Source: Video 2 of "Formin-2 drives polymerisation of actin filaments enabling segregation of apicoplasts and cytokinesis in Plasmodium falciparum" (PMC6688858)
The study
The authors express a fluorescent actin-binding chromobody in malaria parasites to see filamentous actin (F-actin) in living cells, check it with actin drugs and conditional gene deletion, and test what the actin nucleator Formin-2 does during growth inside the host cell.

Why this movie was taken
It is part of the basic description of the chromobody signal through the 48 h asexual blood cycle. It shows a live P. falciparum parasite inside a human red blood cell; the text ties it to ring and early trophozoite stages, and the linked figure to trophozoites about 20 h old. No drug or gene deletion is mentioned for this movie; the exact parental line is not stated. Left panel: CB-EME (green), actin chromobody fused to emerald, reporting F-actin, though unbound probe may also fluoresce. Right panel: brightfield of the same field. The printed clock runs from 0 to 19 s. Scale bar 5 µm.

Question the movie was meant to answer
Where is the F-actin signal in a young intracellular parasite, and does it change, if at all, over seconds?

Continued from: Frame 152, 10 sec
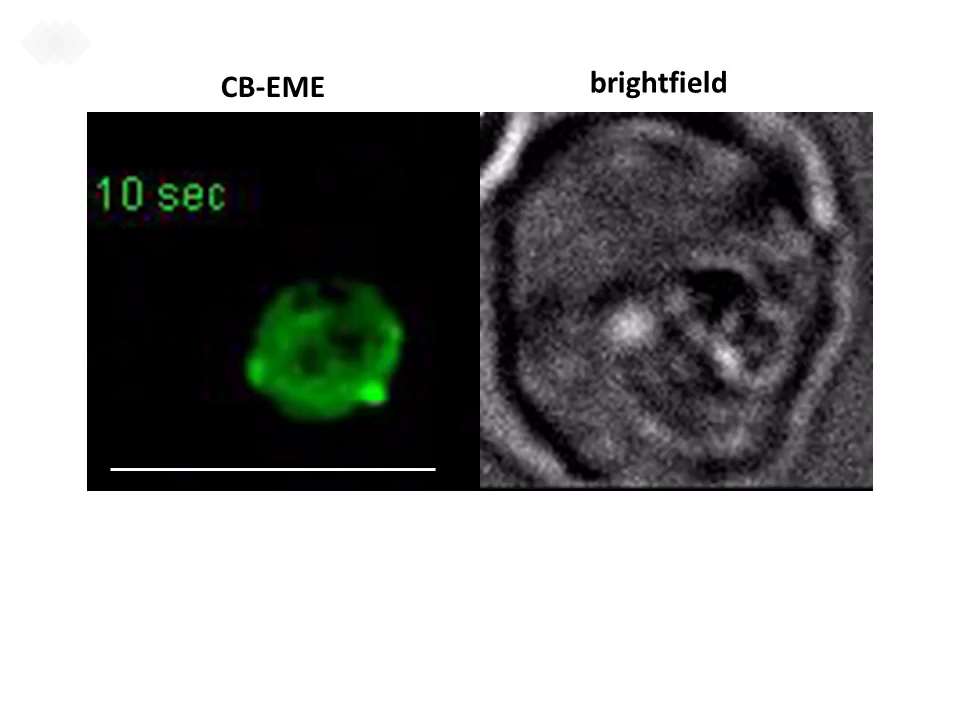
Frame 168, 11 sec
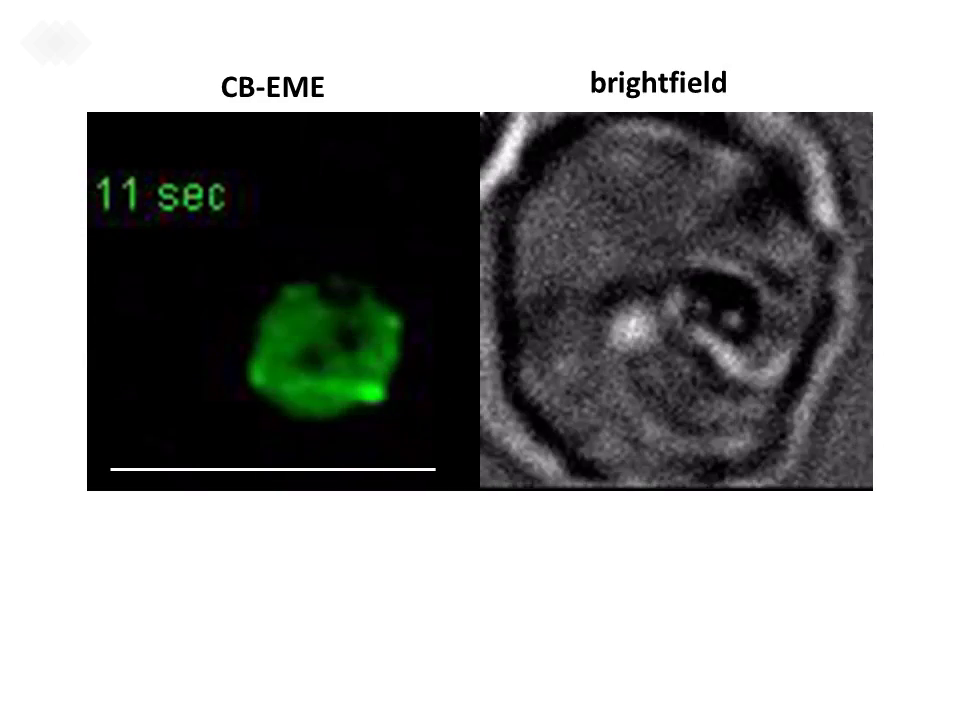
The parasite's F-actin now appears to extend across the cell as well as around its edge. From the dominant focus, which stays in place but elongates inward, a thin, nearly straight chromobody streak runs about 1.8 µm to the opposite focus, fading along the way. A filament bundle may have assembled between the two sites, or an existing one may have come into focus. It could cross the cytoplasm or lie along the upper or lower surface; this single view cannot distinguish these.

The opposite focus shifts about 0.1–0.2 µm to a sharper corner without brightening, and a small spot marks another corner on the dominant focus's flank, toward the vacuole. The outline becomes more polygonal, as tension between actin-rich sites might produce, though this remains a guess.

A probe-poor pocket opens the vacuole-side edge. In brightfield, the vacuole's dark body becomes larger and rounder, with two bright spots inside, probably from turning haemozoin; tilt or refocusing could contribute to both changes.

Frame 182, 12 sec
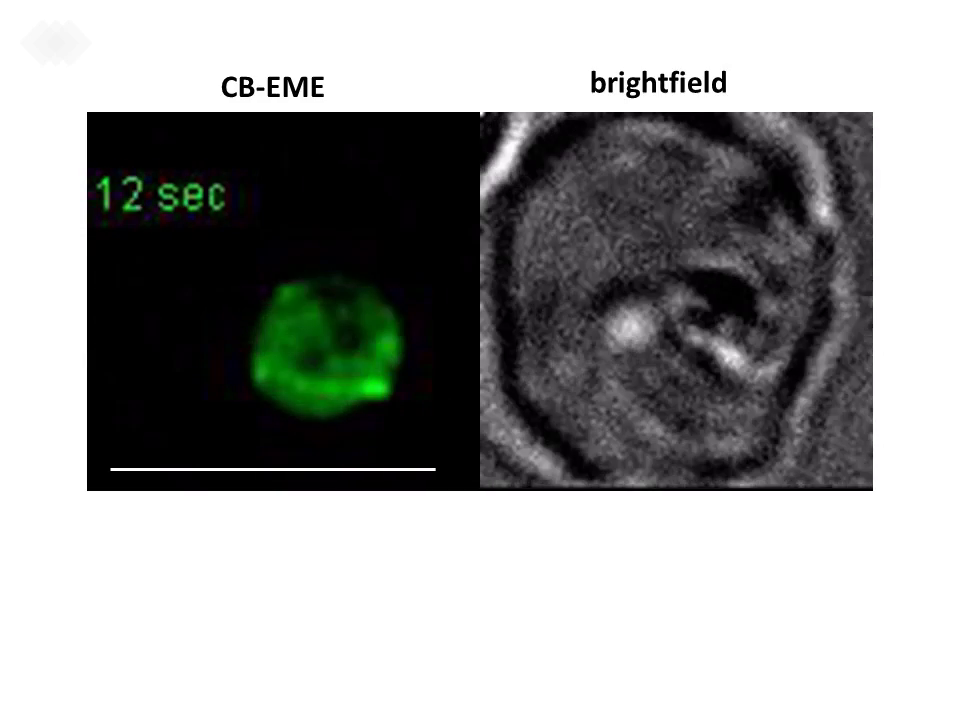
The parasite keeps the F-actin connection between its two opposite foci, as a band no wider and about as strong relative to the cell as last second. Its persistence a second later makes a one-frame fluctuation less likely, and suggests a filament bundle held between the two sites; whether it crosses the cytoplasm or follows the upper or lower surface remains open.

The dominant focus moves only about 0.1 µm and stays brightest, so this site has now lasted longer than the vacuole-side focus did in its compact form. On its flank, the small corner spot gives way to a broader chromobody patch 0.3–0.4 µm nearer, probably through local loss and assembly or a cluster sliding back.

The outline rounds up although both main foci persist, again showing that F-actin and corners are not strictly coupled. A thin chromobody rim now closes the vacuole-side edge, so last second's gap was not a lasting opening. In brightfield, the vacuole's dark body shrinks to a notched wedge, probably from turning haemozoin or tilt.

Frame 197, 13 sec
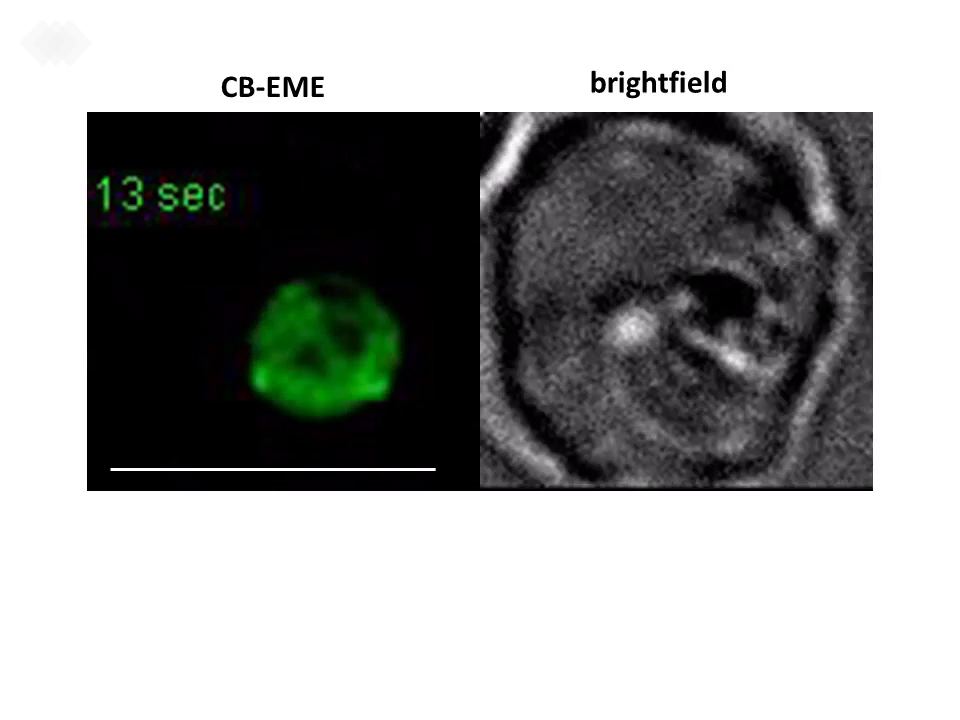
The parasite loosens the F-actin band between its two opposite foci without losing it. The chromobody band widens from about 0.35 to 0.45 µm and shifts slightly toward the lower edge, but remains clearly stronger than the cytoplasm on its inner side. A tight bundle has probably spread into more separate or shorter filaments, although slight defocus would look similar.

The dominant focus keeps its place but dims sharply and narrows along the edge, more than the gradual fading of the whole cell can explain, while the opposite focus brightens and shifts about 0.1–0.2 µm along the edge. The two are now similarly strong. Filaments have probably been lost at one site and gained at the other; tilt could produce this reciprocal change too. The patch on the dominant focus's flank spreads into a weaker rim. A small corner persists at the dimmer focus, so protrusion need not fall as quickly as F-actin.

Inside, the probe-poor patches separate more clearly. The vacuole's dark body changes little in brightfield, giving no sign of a large tilt or focus shift.

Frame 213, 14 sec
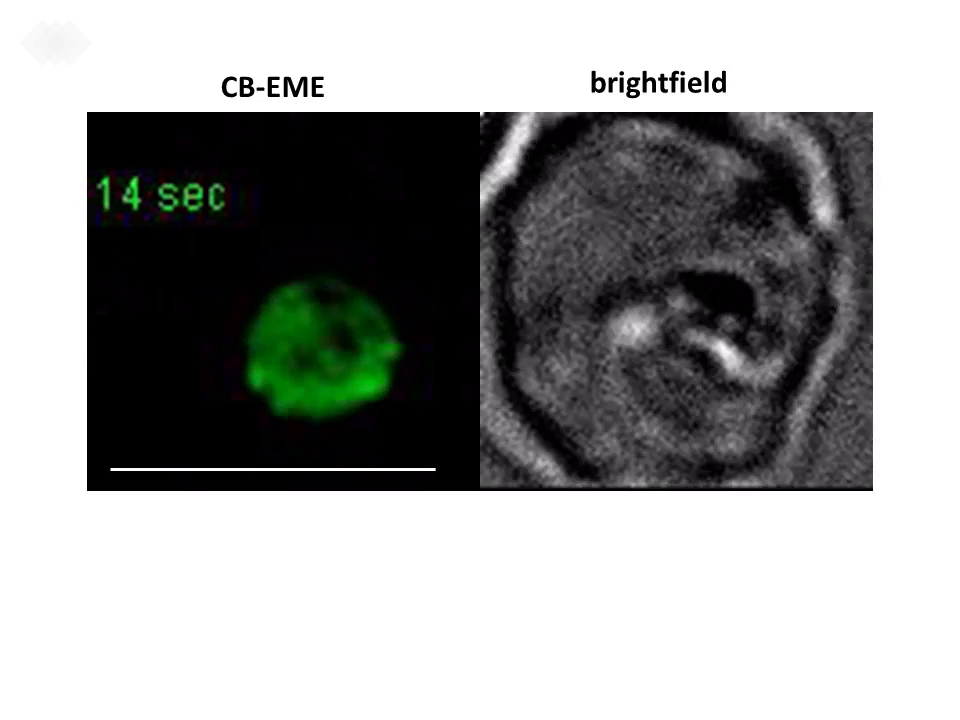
The parasite makes its surface more irregular while its F-actin band along the lower edge holds. The band, now narrower than a second ago, joins the formerly dominant focus, which spreads up its own flank but is no weaker relative to the rest of the cell. The opposite focus dims yet stays as a small spot, with a dip and a second, weaker corner next to it on a scalloped edge. Filaments have probably been partly lost at the opposite site, so last second's gain there was brief.

About 0.7 µm from the dominant site, toward the vacuole, a small spot sits on a pointed bump where there was only a weak rim a second ago. It lies close to the chromobody patch seen at 12 s, so the same stretch of cortex may have regained filaments, pushing the membrane outward; a cluster could also have slid there.

Diffuse chromobody fills part of the probe-poor patch farthest from the vacuole. The vacuole's dark body becomes smoother and the adjacent bright streak stronger in brightfield, from turning haemozoin or slight refocusing, which could soften the foci but would not readily create the new bump.

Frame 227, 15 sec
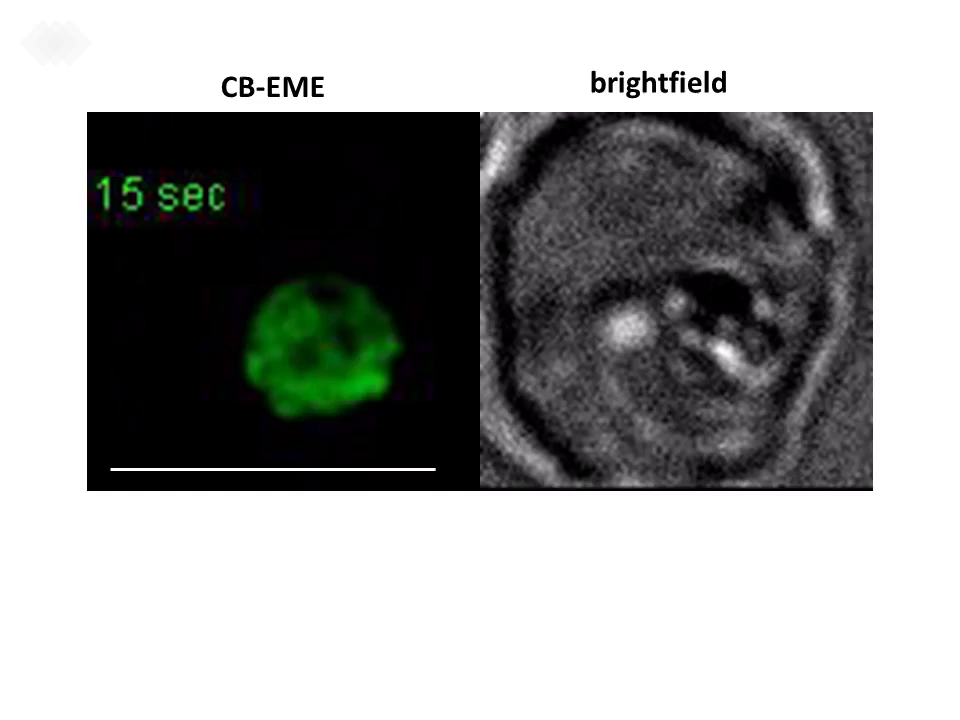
The parasite keeps F-actin at the same long-lived site and along its lower edge, with little net gain or loss. The strongest chromobody patch stays at the dominant corner, within about 0.1 µm of its last position and equally strong relative to the cell, and the band still runs from it just above the lower edge toward the opposite flank. Filaments here are probably being maintained or replaced in place while smaller clusters around them change.

The bump toward the vacuole persists for a second frame without brightening. On the opposite flank, the remaining spot weakens into a smoother rim on a rounded bulge, with a dip below it, so protrusion there does not require a compact focus.

The rounded probe-poor pocket inside stays separate from the vacuole-side region. In brightfield, the vacuole's dark body shrinks between two bright spots, probably as haemozoin turns; the host rim also changes, so refocusing may alter some of these features.

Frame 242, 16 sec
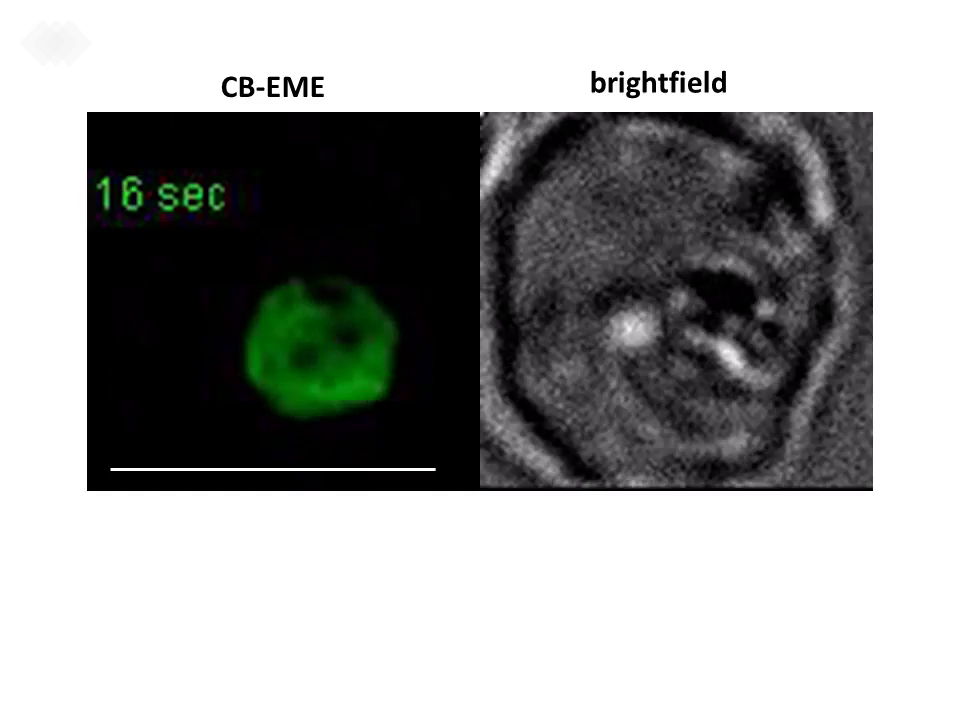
The parasite relaxes its scalloped surface into a smoother, faceted outline as its cortical F-actin becomes more even. The pointed bump on the vacuole-facing side of the dominant site flattens to a blunt corner after about two seconds, and the dip on the opposite flank fills in. Short filament clusters supporting these features have probably disassembled or spread along the cortex, letting membrane tension smooth the surface, although slight defocus could also soften small bumps.

The formerly dominant site still carries the strongest chromobody signal, but its patch thins into a narrow streak just inside the lower edge. This fits partial filament loss at a site that keeps some F-actin, rather than complete turnover there.

The rounded probe-poor pocket inside stays in place and becomes clearer, so it is more likely an organelle or vesicle than a passing gap in the signal. The vacuole's dark body changes only modestly in brightfield, making a large tilt unlikely.

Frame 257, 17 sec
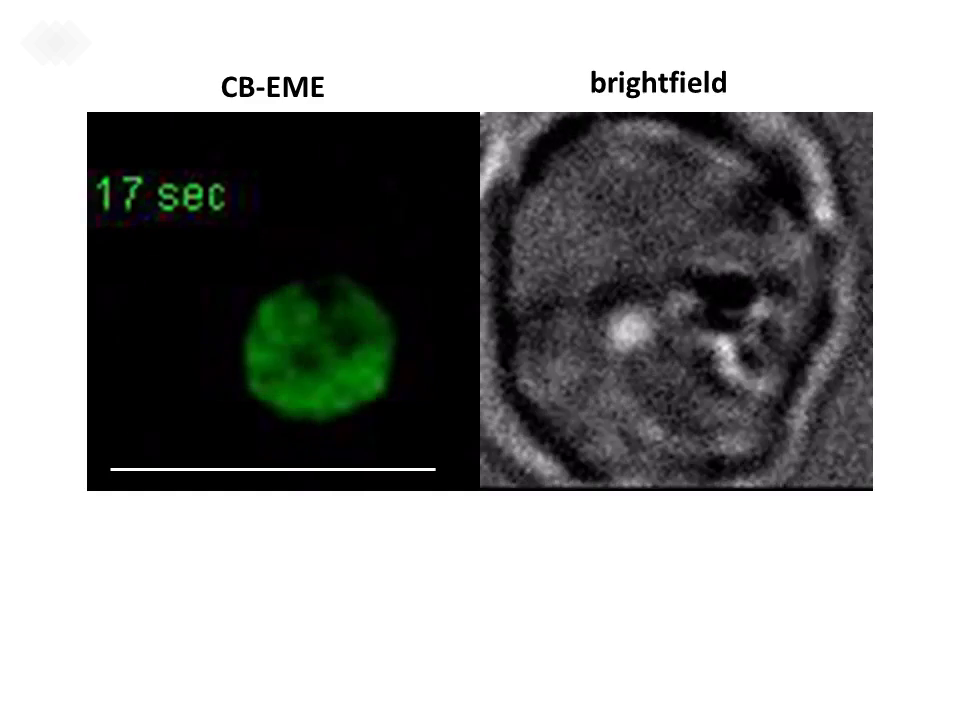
The parasite loosens what remains of its strongest F-actin site and rounds up further. The narrow chromobody streak inside the lower edge spreads into a broader, mottled band closer to the surface, with only a weak patch left near the old corner. Filaments have probably unbundled or been severed into shorter pieces that stay near the cortex, since the cytoplasm on the band's inner side does not brighten to match. The faceted lower edge becomes a smooth curve, as membrane tension would produce once local cortical support weakens.

On the opposite flank, toward the vacuole, chromobody gathers into a diffuse patch inside the edge, without a compact focus or protrusion. The rounded pocket stays dark, separate and within about 0.1 µm of its last place while the cortex changes around it, which favours a persistent organelle.

In brightfield, the vacuole's dark body narrows and the adjacent bright streak bends into a hook, probably as haemozoin turns. The host's internal contrast also changes, so slight refocusing could account for part of the softening.

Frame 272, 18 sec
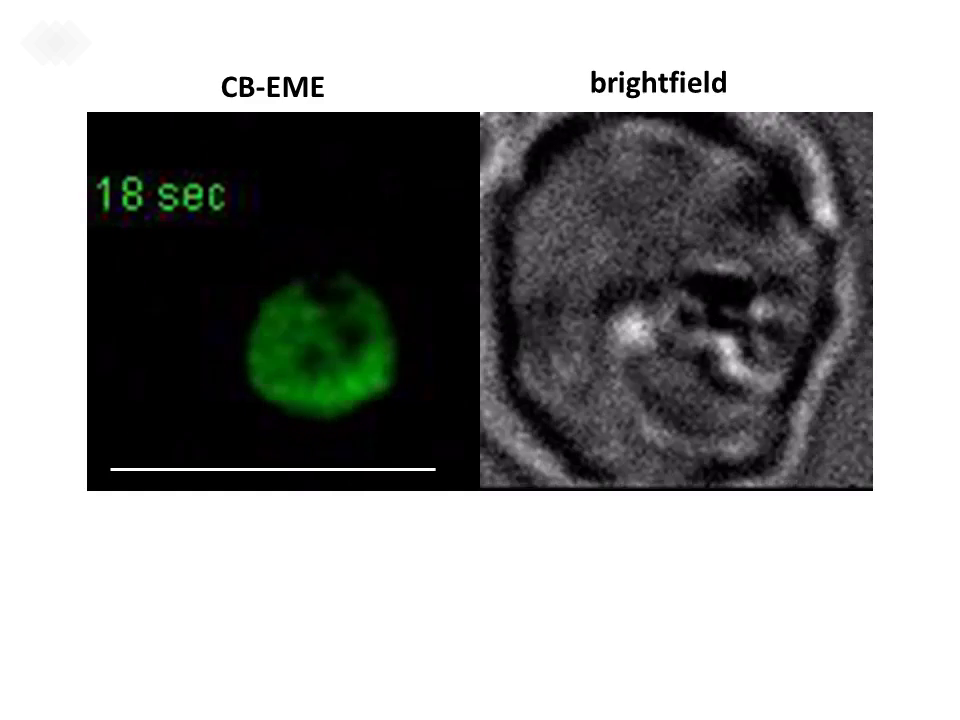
The parasite tightens its cortical F-actin band along the lower edge, with the strongest chromobody signal again on the side of the formerly dominant corner, about 0.3 µm inward from where that focus sat. The band never disappeared, so filaments have probably re-bundled beneath a surface that kept some of them throughout. This gives some support to a favoured region for F-actin, though not to one fixed point. A blunt corner returns with the band, but no sharp protrusion. On the opposite flank, the diffuse patch evens out, so it did not mature into a focus.

The rounded probe-poor pocket remains separate in nearly the same place, again favouring a persistent organelle or vesicle; the nucleus is possible, but nothing here marks it. Beside the vacuole, the chromobody rim thins to a notch, as it did briefly at 11 s.

In brightfield, the vacuole's dark body becomes ragged, probably from turning haemozoin. A curved border also becomes clearer below the parasite, so refocusing may sharpen the band and pocket.

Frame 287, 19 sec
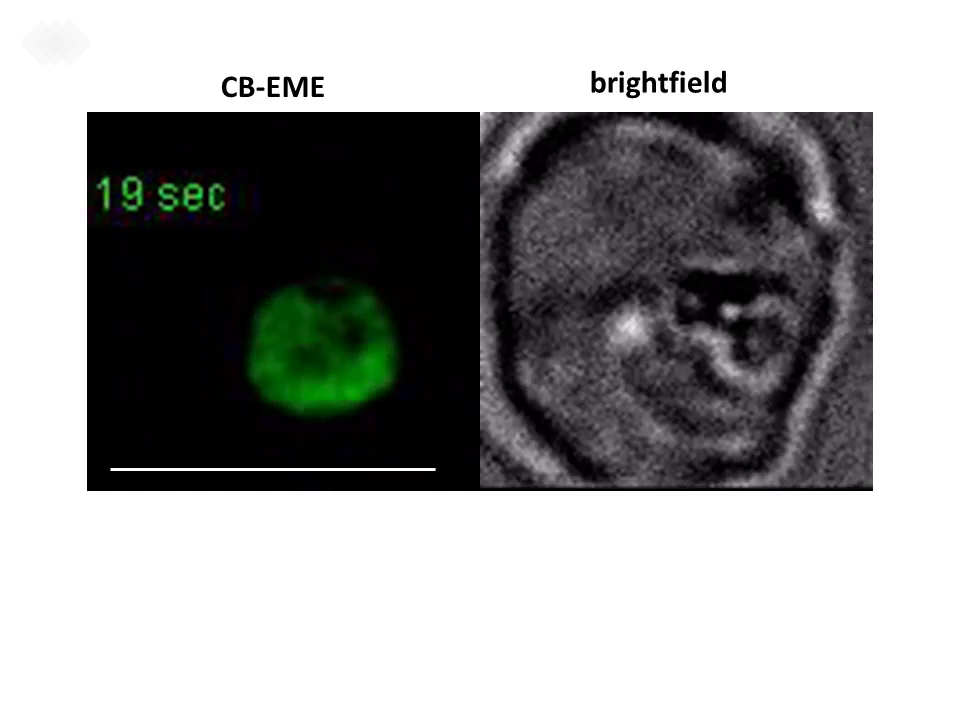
The parasite keeps its tightened cortical F-actin band for a second frame, slightly stronger relative to the rest of the cell, so the gain outlasts a one-frame fluctuation. Chromobody remains strongest on the side of the formerly dominant corner and now reaches slightly farther up that flank, while the lower edge flattens between two blunt corners. Filaments are probably bundled beneath this surface and may stiffen it, although strong signal again brings no sharp protrusion.

A thin chromobody rim closes the notch beside the vacuole, as it did at 12 s, making a lasting gap unlikely. The rounded probe-poor pocket remains near its earlier position but its border softens. In brightfield, the vacuole's dark body broadens around a bright spot, probably from turning haemozoin, with tilt or refocusing possible.

Over 19 s, the chromobody pattern changes mainly at the periphery: foci last a few seconds, while a band on the side away from the vacuole, distinct since 11 s, varies in width and strength. Total chromobody signal falls steadily by about 40%, probably from bleaching, but this cannot move or restore a focus. The pattern supports F-actin remodelling within seconds, although one focal plane and unbound probe prevent a direct measure of filament turnover.

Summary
A young *Plasmodium falciparum* parasite grows inside a red blood cell by digesting haemoglobin, and its actin is known from other work to form mostly short, unstable filaments. Here chromobody fills the cytoplasm, probably with much of it unbound, and concentrates in foci at the periphery. From 0 to 5 s one focus travels about 1 µm along the edge, as others fade, shift or appear. It breaks into weaker spots at 7 s. A focus beside the probable food vacuole peaks at 8 s and is lost by 10 s, when a bright focus dominates a small protrusion on the lower flank. A band links this site to the opposite focus at 11–12 s. The dominant focus dims at 13 s, and the band then stays along the side away from the vacuole to the end, looser at 13 and 17 s and tighter at 18–19 s. The outline switches between scalloped, faceted and smooth. The dark body keeps changing, probably as haemozoin turns, while a round probe-poor pocket stays nearly in place from 7 s, probably an organelle.

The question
The movie largely answers it. The F-actin signal is strongest in a few foci and bands at or just beneath the parasite surface, over a diffuse cytoplasmic signal that is sparse near the probable food vacuole. It changes within seconds: the foci at 0, 5 and 10 s differ in position and strength, and from 13 s a broader lower band gradually replaces the compact spots. Most foci drift around the edge in one sense until 8 s, but by unequal distances and without the interior turning with them, so rotation alone does not explain it. Total signal falls by about 40% over the movie, probably from bleaching; measured against the cell's mean, foci still rise and fall. The brightest foci reach the display limit, so their peak strengths are hard to compare. In the paper's companion movies, older parasites lose this patchiness and show mostly diffuse probe after cytochalasin D or actin-1 deletion, which supports F-actin as the source of the bright structures. With one parasite, one focal plane and no drug in this movie, turnover cannot be measured and not every focus is proved to be F-actin.

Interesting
First, a focus travels along the cortex at about 0.2 µm/s from 0 to 5 s. This could be directional assembly and loss, or myosin-driven transport. I am fairly confident of the displacement but not the mechanism. Bleaching marks on the focus, fast volumetric imaging and conditional loss of candidate myosins could separate these.

Second, the lower flank keeps F-actin signal from 8 s to the end, first as a compact focus and then as a band, weakening at 16–17 s and recovering at 18–19 s about 0.3 µm away. It could be a region of nucleation or anchoring. Confidence is moderate for persistence, low for a fixed site. Co-imaging Formin-2 and the apicoplast, then deleting Formin-2, would test this.

Third, small protrusions often carry foci (5, 8 and 10 s), but corners also persist as signal falls (13 s), and the band at 19 s lacks a sharp protrusion. F-actin may start or support shape changes, or membrane shape may gather it. In other work, ring-stage parasites switch between amoeboid and spherical forms, and jasplakinolide, which affects actin dynamics, prevents the amoeboid form [PMC12116788]. Confidence is moderate for the association, low for cause. A separate membrane marker, with measured time lags, and acute actin inhibition could test the order and the need for filaments.

